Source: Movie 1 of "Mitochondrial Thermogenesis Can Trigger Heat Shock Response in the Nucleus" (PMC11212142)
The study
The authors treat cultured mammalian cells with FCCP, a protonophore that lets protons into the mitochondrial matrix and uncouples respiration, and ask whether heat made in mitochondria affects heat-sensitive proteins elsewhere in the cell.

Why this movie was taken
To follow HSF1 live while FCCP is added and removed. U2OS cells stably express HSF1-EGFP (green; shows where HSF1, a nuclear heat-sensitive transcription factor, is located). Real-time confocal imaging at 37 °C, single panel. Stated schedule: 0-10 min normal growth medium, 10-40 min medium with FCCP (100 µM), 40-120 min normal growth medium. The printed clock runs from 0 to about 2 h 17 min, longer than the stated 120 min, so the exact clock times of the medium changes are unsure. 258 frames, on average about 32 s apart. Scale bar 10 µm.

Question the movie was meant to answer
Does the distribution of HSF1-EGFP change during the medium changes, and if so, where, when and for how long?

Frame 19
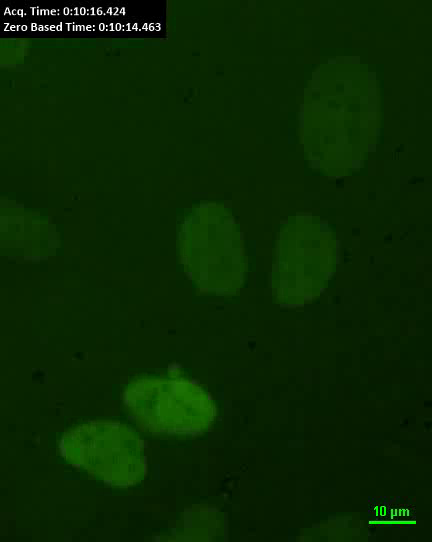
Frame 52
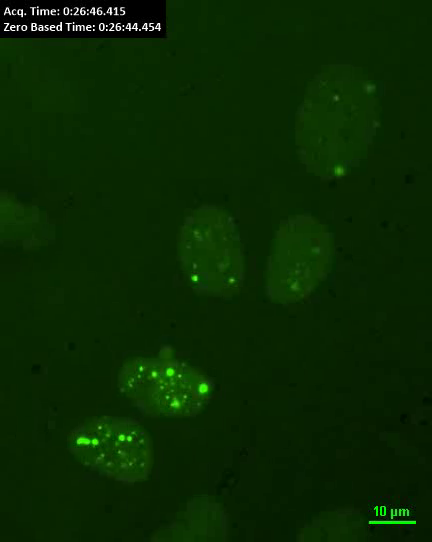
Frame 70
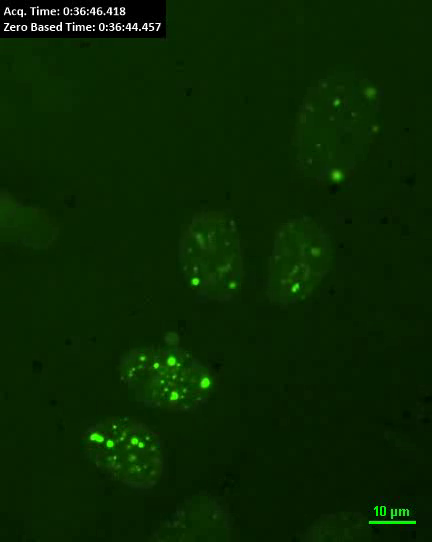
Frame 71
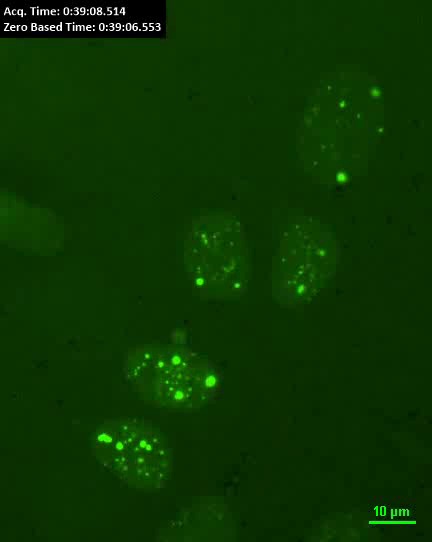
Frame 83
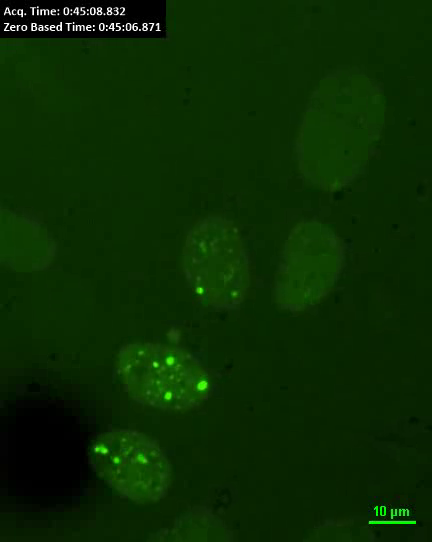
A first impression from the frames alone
Nuclei contract under FCCP and re-expand after washout, and foci seem to come first. Seen: nuclear cross-section falls during the probable FCCP exposure (notes: about 12-16%) and recovers after the probable washout. In the contact sheets the lower bright nucleus is still about its starting width at frames 30 and 37, when foci are already present, and is clearly narrower by frames 45-67. It is wider again by about frame 81 while foci still persist. If this order holds, crowding from contraction cannot be what starts HSF1 clustering, and contraction is a second, separate readout of the FCCP state. Known: ATP depletion compacts chromatin reversibly in HeLa cells (PMC3694102, cited in the notes). Inference: the nucleus may be reporting energy or ion/water balance while HSF1 reports a different branch. Caveat: the outline is drawn by HSF1-EGFP itself, so a dimming nucleoplasm could make the edge appear to move inward.

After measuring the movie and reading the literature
Nuclei often shrink before HSF1 spots are detected
In one recorded run, nuclei shrank by roughly a tenth after the switch to FCCP medium, before HSF1 spots were detected in 10 of 12 nuclei that could be timed, and began widening again around the second medium change while spots were still strong; whether FCCP itself causes this is untested.

No vehicle-only medium exchange, DNA or lamin marker, or z-stack was available, so what follows concerns nuclear section area, and whether FCCP causes the change is untested.

The first reader was right that nuclei become smaller and then recover. Five of five measurable nuclei in Movie 1 fall to 0.85-0.90 of their starting area. Dimming does not explain it: lowering contrast to 55% in a real frame and adding real foci left measured area equal or larger.

The proposed order, foci first, is not supported. In Movie 1 area falls first in three nuclei; the two bright ones are near ties, and the lower bright nucleus, on which the reader relied, may show foci slightly first. In the wide view of the same run, contraction comes first in 10 of 12 timed nuclei, foci first in one, and one is a tie. Dim foci are hard to detect, so the lag is an upper limit. Outside this run the order repeats in one MCF10A nucleus; in the A549 nucleus that forms foci, both changes begin in the same one-minute frame; a second U2OS run shows a fall hardly above its drift. The argument that crowding "cannot" start clustering therefore loses its basis, without crowding being shown to matter.

Recovery parts company with the foci. Across the gap at 36:46-39:08, probably the washout, four Movie 1 nuclei widen by 6-11% between two frames while foci are near maximum. The wide view shows a smaller step, 0.917 to 0.953, and a slower remainder. Foci in the upper nucleus move apart by 3.1±0.9%; two other nuclei are inconclusive. One MCF10A nucleus regains its area while foci grow, and one A549 nucleus shrinks 3-4% without foci. In these cells contraction was neither sufficient for foci nor needed to keep them, which supports two separable readouts.

Measurements against true shrinkage exist. Distances between early foci did not shrink in the upper nucleus (0.0±0.8%), and fell clearly only in the left one, from three foci. Neighbouring nuclei drew together by up to 7%. A change of plane or shape remains a serious rival.

Water and ion movement is my best guess. Simple energy loss is less likely, because ATP depletion left U2OS nuclear volume unchanged while strong hyperosmolarity reduced it, and deprivation did not change it in HL-1 cells. 

The paper counts foci; I found no mention of nuclear size in Figure 3, Figure S5 or the passages read. What is left as new is a timing relation, mostly from one run. The decisive test is a vehicle-only exchange with a nuclear marker, z-stacks and measured osmolality.

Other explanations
1) Focus/z shift or change in cell or nuclear shape, so that only the section changes (about 30%). For: single plane; timing at exchanges; nuclei move together; MCF10A contrast also jumps at frame 44; landmarks inside the upper nucleus did not contract early; neighbouring nuclei drew together by up to 7% (right-top 150->140 px), so cells also moved. Against: edge width shows no consistent change, though it is noisy at 4-8 px; the initial fall is gradual. 
2) ATP loss compacting chromatin and nucleus (about 15%). For: reversible compaction in HeLa (PMC3694102). Against: unchanged nuclear volume on ATP depletion in U2OS and under deprivation in HL-1; MCF10A area recovers during the FCCP period. Those studies did not test FCCP in the passages read. 
3) Crowding from contraction as a contributor to clustering (about 10-15%, overlapping with the others). For: order in 10 of 12. Against: 1 A549 nucleus contracts without foci; foci persist after widening; the lag is an upper bound set by focus detection; lower bright nucleus tie or foci first. 
4) Dimming of the EGFP outline (<5%): excluded by the synthetic test in Movie 1. 
5) Compression artefact (<5%): explains shared 2-4% sawtooth, not 10-15%; Movie 2, separately encoded, agrees.

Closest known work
Nearest opened: PMC12945098, U2OS: nuclear volume unchanged after azide or antimycin A, reduced by 2 M sorbitol. Same cell type and question; differs in drug, fixed cells, no HSF1. 
PMC3694102 (opened): reversible chromatin compaction in live HeLa on azide + 2-deoxyglucose; no nuclear outline or HSF1 order in the passages read. 
PMC4635527 (opened): deprivation compacts chromatin reversibly in HL-1 with no significant nuclear-volume change. 
PMC11212142 (source, opened): foci only. 
PMC7948973, PMC7921423, PMC8467775 (abstracts only): condensates or foci under hyperosmotic stress, not FCCP or HSF1. 
Left as new: the timing of nuclear section area against HSF1 foci during FCCP exchange, essentially from one run.

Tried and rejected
Steepest-gradient edge: captured by foci, false 40-60% shrinkage, discarded. First half-level run merged the two bright nuclei, redone with a watershed split. Nucleolar distance in Movies 3 and 10: tracker froze, so no edge-independent check there. Movie 9 area after frame 60: segmentation doubtful. First edge-width script returned no values, repeated in a check. Selection: only 13 of the many nuclei in Movie 2 passed the contrast and stability filter, favouring bright isolated ones. Adding foci inflates the upper bright nucleus by about 6-7% in the synthetic test, so its later area is overestimated.

